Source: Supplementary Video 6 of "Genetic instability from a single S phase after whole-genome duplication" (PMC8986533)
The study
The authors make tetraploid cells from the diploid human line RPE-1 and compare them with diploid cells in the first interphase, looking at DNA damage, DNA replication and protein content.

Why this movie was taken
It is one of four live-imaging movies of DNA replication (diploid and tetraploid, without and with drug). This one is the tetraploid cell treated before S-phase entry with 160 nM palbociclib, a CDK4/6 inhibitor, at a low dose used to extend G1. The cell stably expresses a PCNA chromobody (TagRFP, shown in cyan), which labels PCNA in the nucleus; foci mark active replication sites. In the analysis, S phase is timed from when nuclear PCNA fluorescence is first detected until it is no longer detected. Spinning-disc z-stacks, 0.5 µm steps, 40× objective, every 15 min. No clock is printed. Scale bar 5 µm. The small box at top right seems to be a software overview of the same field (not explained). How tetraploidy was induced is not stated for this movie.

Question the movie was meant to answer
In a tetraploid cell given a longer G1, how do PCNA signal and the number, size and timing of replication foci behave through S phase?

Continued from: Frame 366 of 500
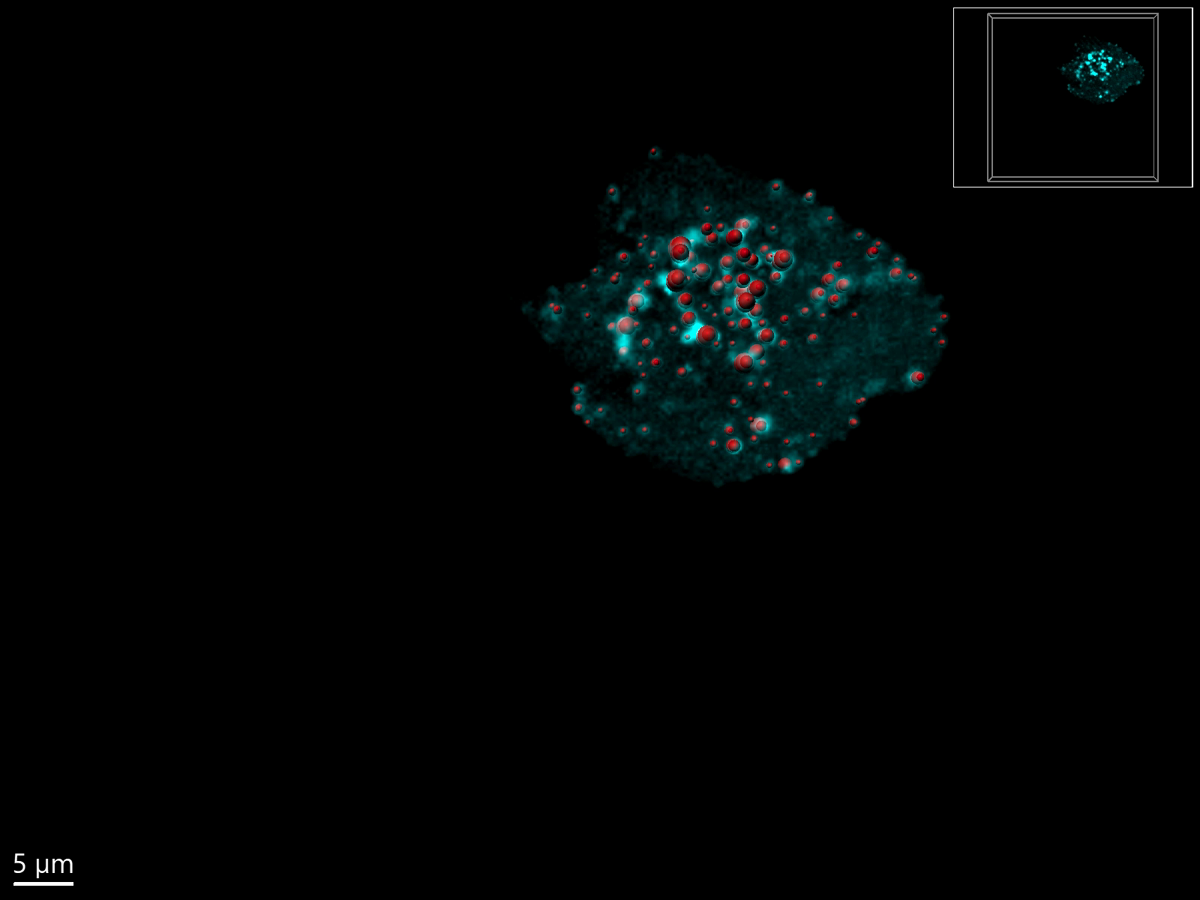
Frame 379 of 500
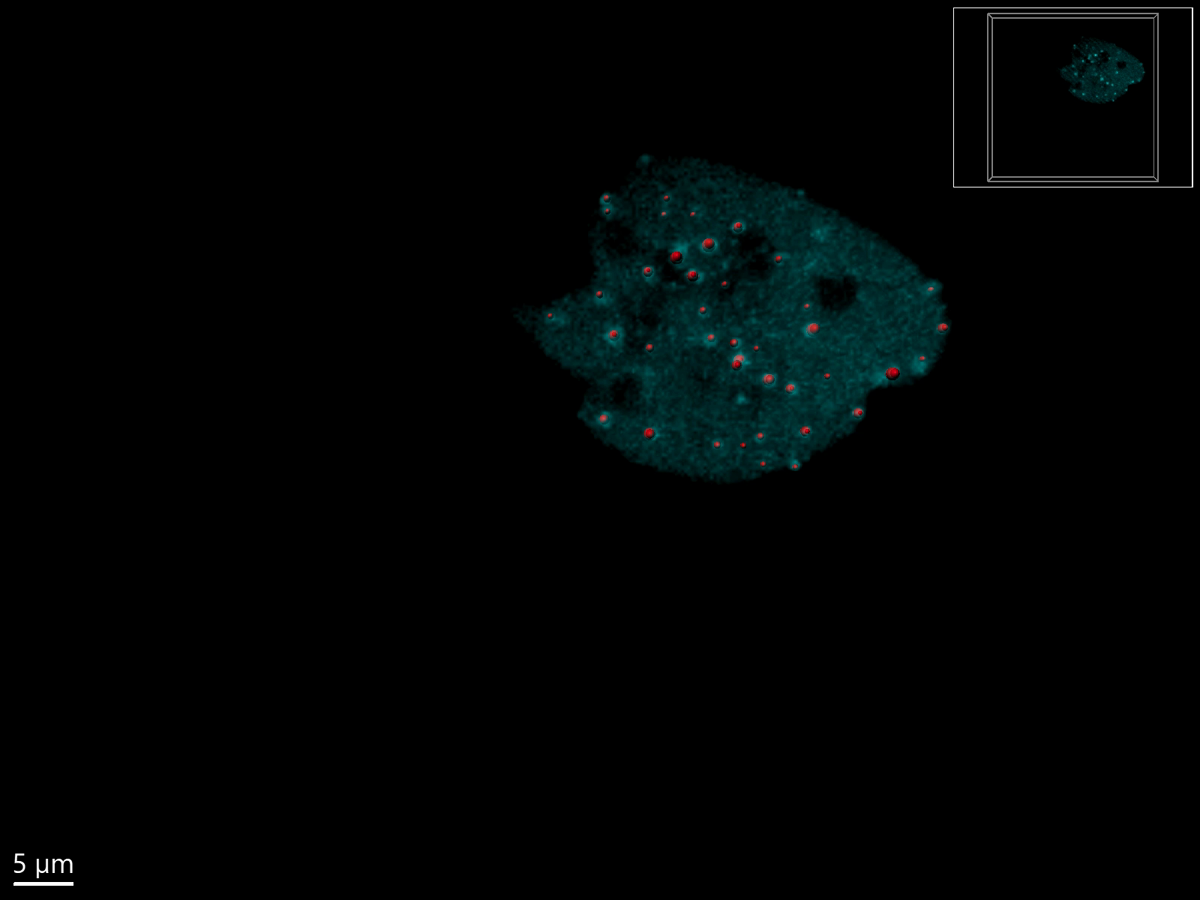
The tetraploid nucleus is completing its last large replication domains, and most PCNA has passed from forks into the free nuclear pool. The central clusters, including the elongated accumulation, collapse first into smaller, dimmer foci. Most of those then disappear, leaving a few dozen scattered through the interior and along the edge. As the foci fall, the PCNA haze evens out across the whole nucleus, as expected when clamps are unloaded from finished forks, probably by ATAD5-RFC. Bleaching should not raise the diffuse signal, although display scaling may exaggerate it.

Several sharply rounded gaps still exclude this pool, so they are most likely nucleoli, while the broader gaps that have filled were probably replicated chromatin without bound clamps. A few foci beside the nucleoli and one near the marginal indentation remain, consistent with final late domains. The near-synchronous loss of the central clusters weakens my suggestion that they included lasting repair sites, though some remaining foci could be repair.

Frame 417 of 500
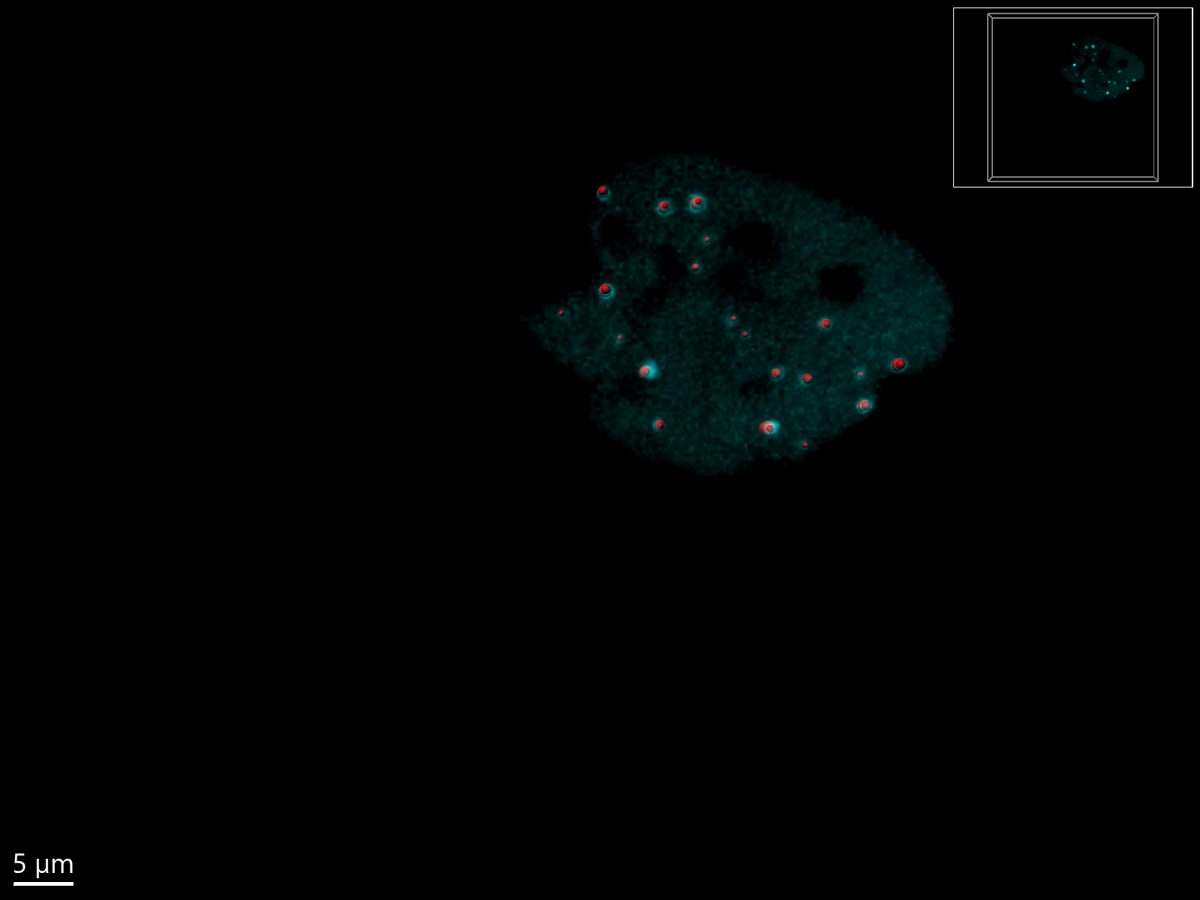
The tetraploid nucleus is in the closing stretch of S phase, but a small set of sites still holds PCNA firmly. Marked foci fall from a few dozen to about twenty, quickly at first and then hardly at all. Most losses are small foci, as expected when the last scattered forks meet and their clamps are unloaded.

Several survivors keep their positions over successive time points, including those at the marginal indentation. Others brighten, notably one beside the probable nucleolus at the base of the pointed lobe and one near the lower edge. Calling the last large domains nearly complete was therefore premature. These sites are probably late heterochromatin still loading clamps, but their persistence revives the repair explanation, which needs a damage marker.

The nucleoplasmic haze dims even as foci are lost, so it no longer tracks clamp release. Reloading into so few foci seems unlikely to explain this alone; loss of PCNA or chromobody, bleaching or display scaling could contribute. The rounded gaps stay sharp, still consistent with nucleoli.

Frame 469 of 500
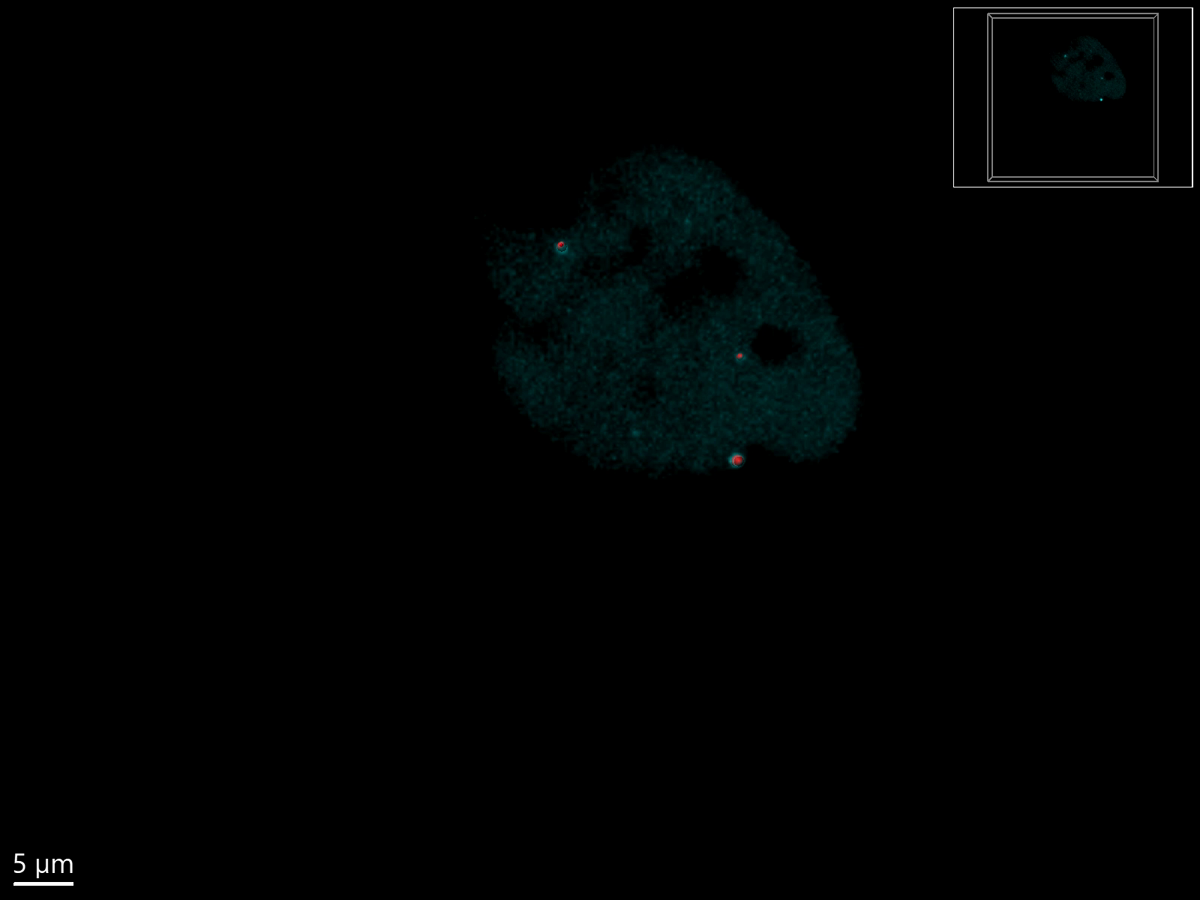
The tetraploid nucleus has almost finished S phase, with PCNA retained at only three marked sites. Foci drop from about twenty to a handful in the first half of the interval, then the loss slows. Several dim or blur before disappearing, as expected when the last forks in a domain converge and their clamps are unloaded. The bright foci at the base of the pointed lobe and near the lower edge also fade this way, so they were probably late domains completing, which weakens my repair suggestion for them.

The survivors, in the cleft by the pointed lobe, beside a nucleolus and next to the marginal indentation, keep their relative positions even as the nucleus turns and reshapes at the end. They could be the slowest heterochromatin or persistent repair sites, which PCNA alone cannot distinguish. The dim, even pool that still outlines the nucleoli is probably unbound PCNA, so the nucleus nears G2 with PCNA still detectable.

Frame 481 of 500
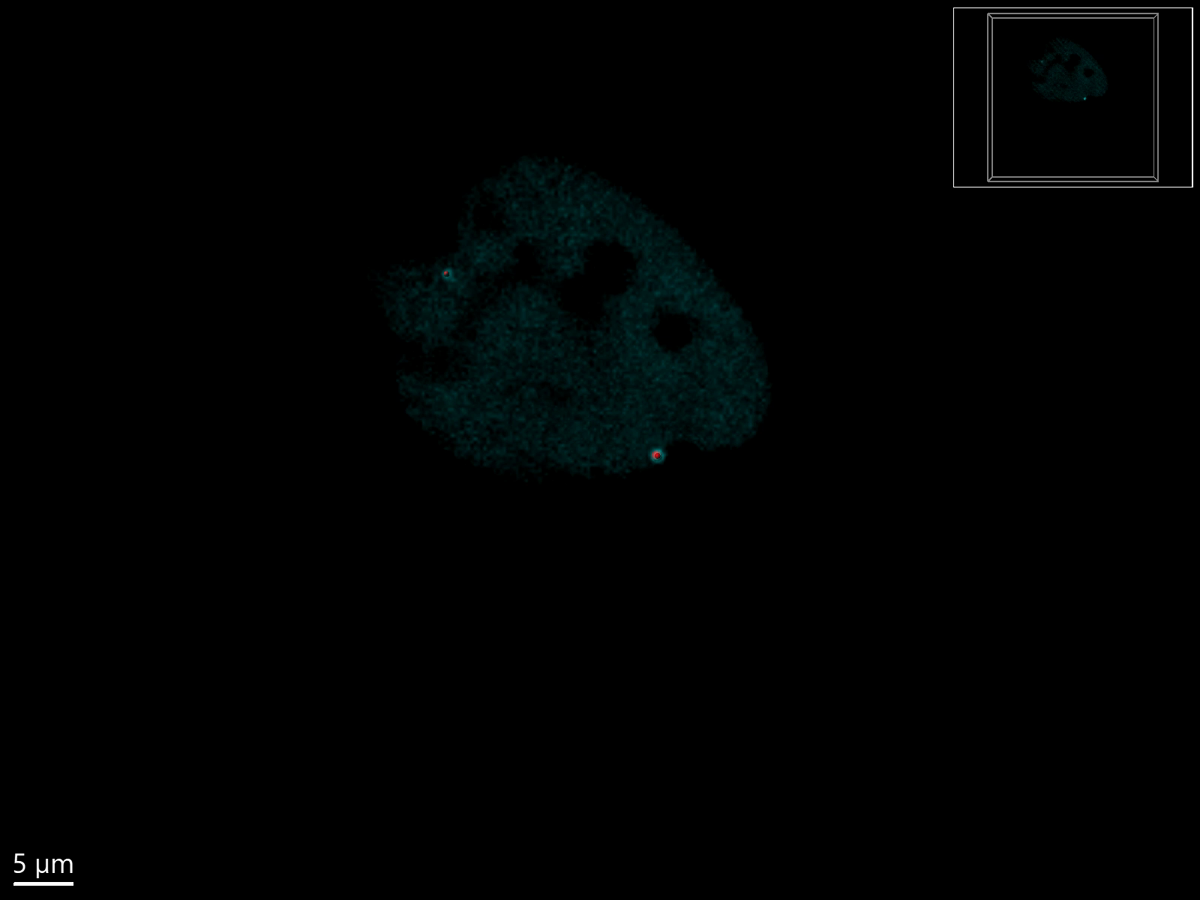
The tetraploid nucleus has all but closed replication, losing one more of its last PCNA sites and leaving two. The focus beside the nucleolus shrinks and then disappears, as expected when final forks converge and release their clamps, so it now looks more like a slow late domain than a lasting repair site. The focus in the cleft also weakens and may be close behind.

The focus next to the marginal indentation swells briefly and remains bright, without sustained decline. The nucleus drifts and turns by roughly ten degrees, yet the two survivors keep the same spacing, so both appear anchored to chromatin or the nuclear envelope. The persistent one could be unfinished heterochromatin, a repair site or a chromobody aggregate at the nuclear edge; a DNA-synthesis or damage marker would be needed to tell.

The dim nucleoplasmic pool changes little and still outlines the nucleoli, so unbound PCNA remains detectable and the study's S-phase endpoint has not been reached.

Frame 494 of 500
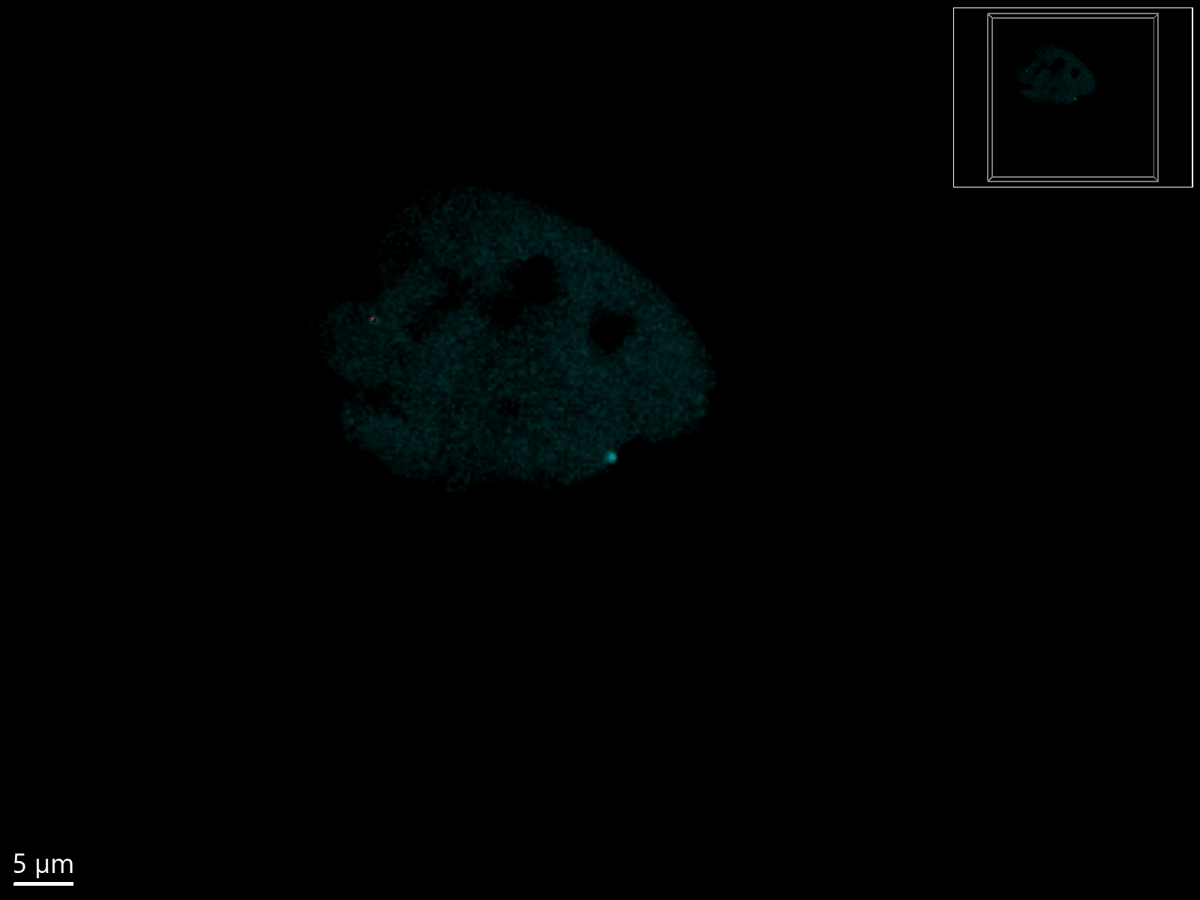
The tetraploid nucleus is at the very end of S phase, with PCNA replication foci reduced to one clear site and one site at the limit of detection. The focus in the cleft by the pointed lobe drops out, then returns as a tiny speck at the same distance from the indentation focus after the nucleus drifts and turns by about ten degrees. It is therefore probably the same chromatin site holding a few remaining clamps, or leaving and re-entering focus, rather than a newly fired origin.

The focus at the marginal indentation is now fading too: it shrinks and loses about a third of its PCNA signal over the interval, while the surrounding pool barely changes, and it ends unmarked though still brighter than its surroundings. This decline fits a slow late domain whose last forks are converging and releasing their clamps, and makes a stable chromobody aggregate less likely. A repair site that is being resolved would look the same.

The weak nucleoplasmic pool still outlines the nucleoli with little change. In HeLa cells with a PCNA chromobody, the end of S phase was scored when the last focus resolved (PMC3447815), so this pool need not mean that DNA is still being copied. With two sites still visible, S phase is not quite finished by that measure either.

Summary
PCNA clamps tether polymerases to replication forks, so chromobody foci show where this tetraploid nucleus is copying DNA. The image changes about every 6.4 frames, giving 79 time points, or about 19.5 h if each is one 15-min acquisition. PCNA signal is almost absent at frame 1, and the first marked foci appear near frame 21 (about 45 min). Foci then fill the nucleus within a few time points, as expected when many licensed origins fire. An early-S-type meshwork persists to about frame 181 (7 h), with marked foci nearly doubling late. From 200 to 283, PCNA shifts partly to the nuclear edge. Between 289 and 334 (11–13 h), about 245–275 marked foci, mostly interior, coexist with growing large domains, probably compact late-replicating chromatin.

After 334, small foci disappear and replication contracts to central clusters around probable nucleoli (353–366). By 379 (about 15 h) these collapse while diffuse PCNA evens out, consistent with clamp unloading. Foci fall to about twenty at 417, three at 469 and two at 481. At 494 one fading unmarked site and one speck remain, and one faint focus is left at 500, with a dim nuclear pool outlining probable nucleoli.

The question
The movie answers well for this one cell. PCNA rises quickly, stays high, then declines in late S. Foci begin small, number about 70 by frame 59 and 115 by frame 200, and peak near 275 at frame 328. They enlarge while many small sites remain active, then become fewer and larger (353–366), and nearly vanish by 500. The companion movies give a comparison. The untreated tetraploid, also about 19.5 h long, shows no more than about a dozen marked foci for its first 10 h, then climbs to about 225 near 15 h before falling to none. Diploids peak at about 165 without drug and 175 with it, over about 14–15 h. Earlier and more numerous foci in the treated tetraploid fit a longer G1 supplying more replication factors. That is an inference from one cell per condition, with detection settings that may differ. Marked foci span at least 18.7 h, and a last faint focus at frame 500 leaves the end of S phase just outside the movie. The diffuse pool is a poor endpoint here: it stays bright in the untreated tetraploid after every focus has gone, and with a PCNA chromobody in HeLa cells, S phase was taken to end when the last focus resolved (PMC3447815).

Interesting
First, a focus at the marginal indentation outlasts nearly all others. It can be followed for over 4 h (387–500), stays anchored as the nucleus turns, roughly doubles in signal by 439–458, then falls to about a quarter of that by 500. A slow late domain finishing replication fits this rise and fall better than a stable aggregate; repair remains possible. The diploid movies also end with a few marked foci, so lingering sites are not peculiar to tetraploids. EdU pulses with γH2AX, RPA and FANCD2 staining could distinguish these.

Second, foci are most concentrated at the nuclear edge near frame 264, before the last large domains gather on one side of the interior around probable nucleoli (366) and collapse nearly together by 379. In HeLa chromobody cells the order was nucleoli first, then periphery (PMC3447815). This could reflect grouped heterochromatin with shared late timing, or a difference between cell lines. I am moderately confident in the order, less in the identity. Nucleolar and satellite-DNA markers with EdU would test it.

Third, the nucleus keeps clefts and lobes through S phase, including a pointed lobe that empties at different times from the upper lobe. These might be scars of abnormal division that separate replication territories locally. The shape is clear; its cause is a guess. Lamin and chromatin imaging from the preceding mitosis, alongside diploid controls, would test this.

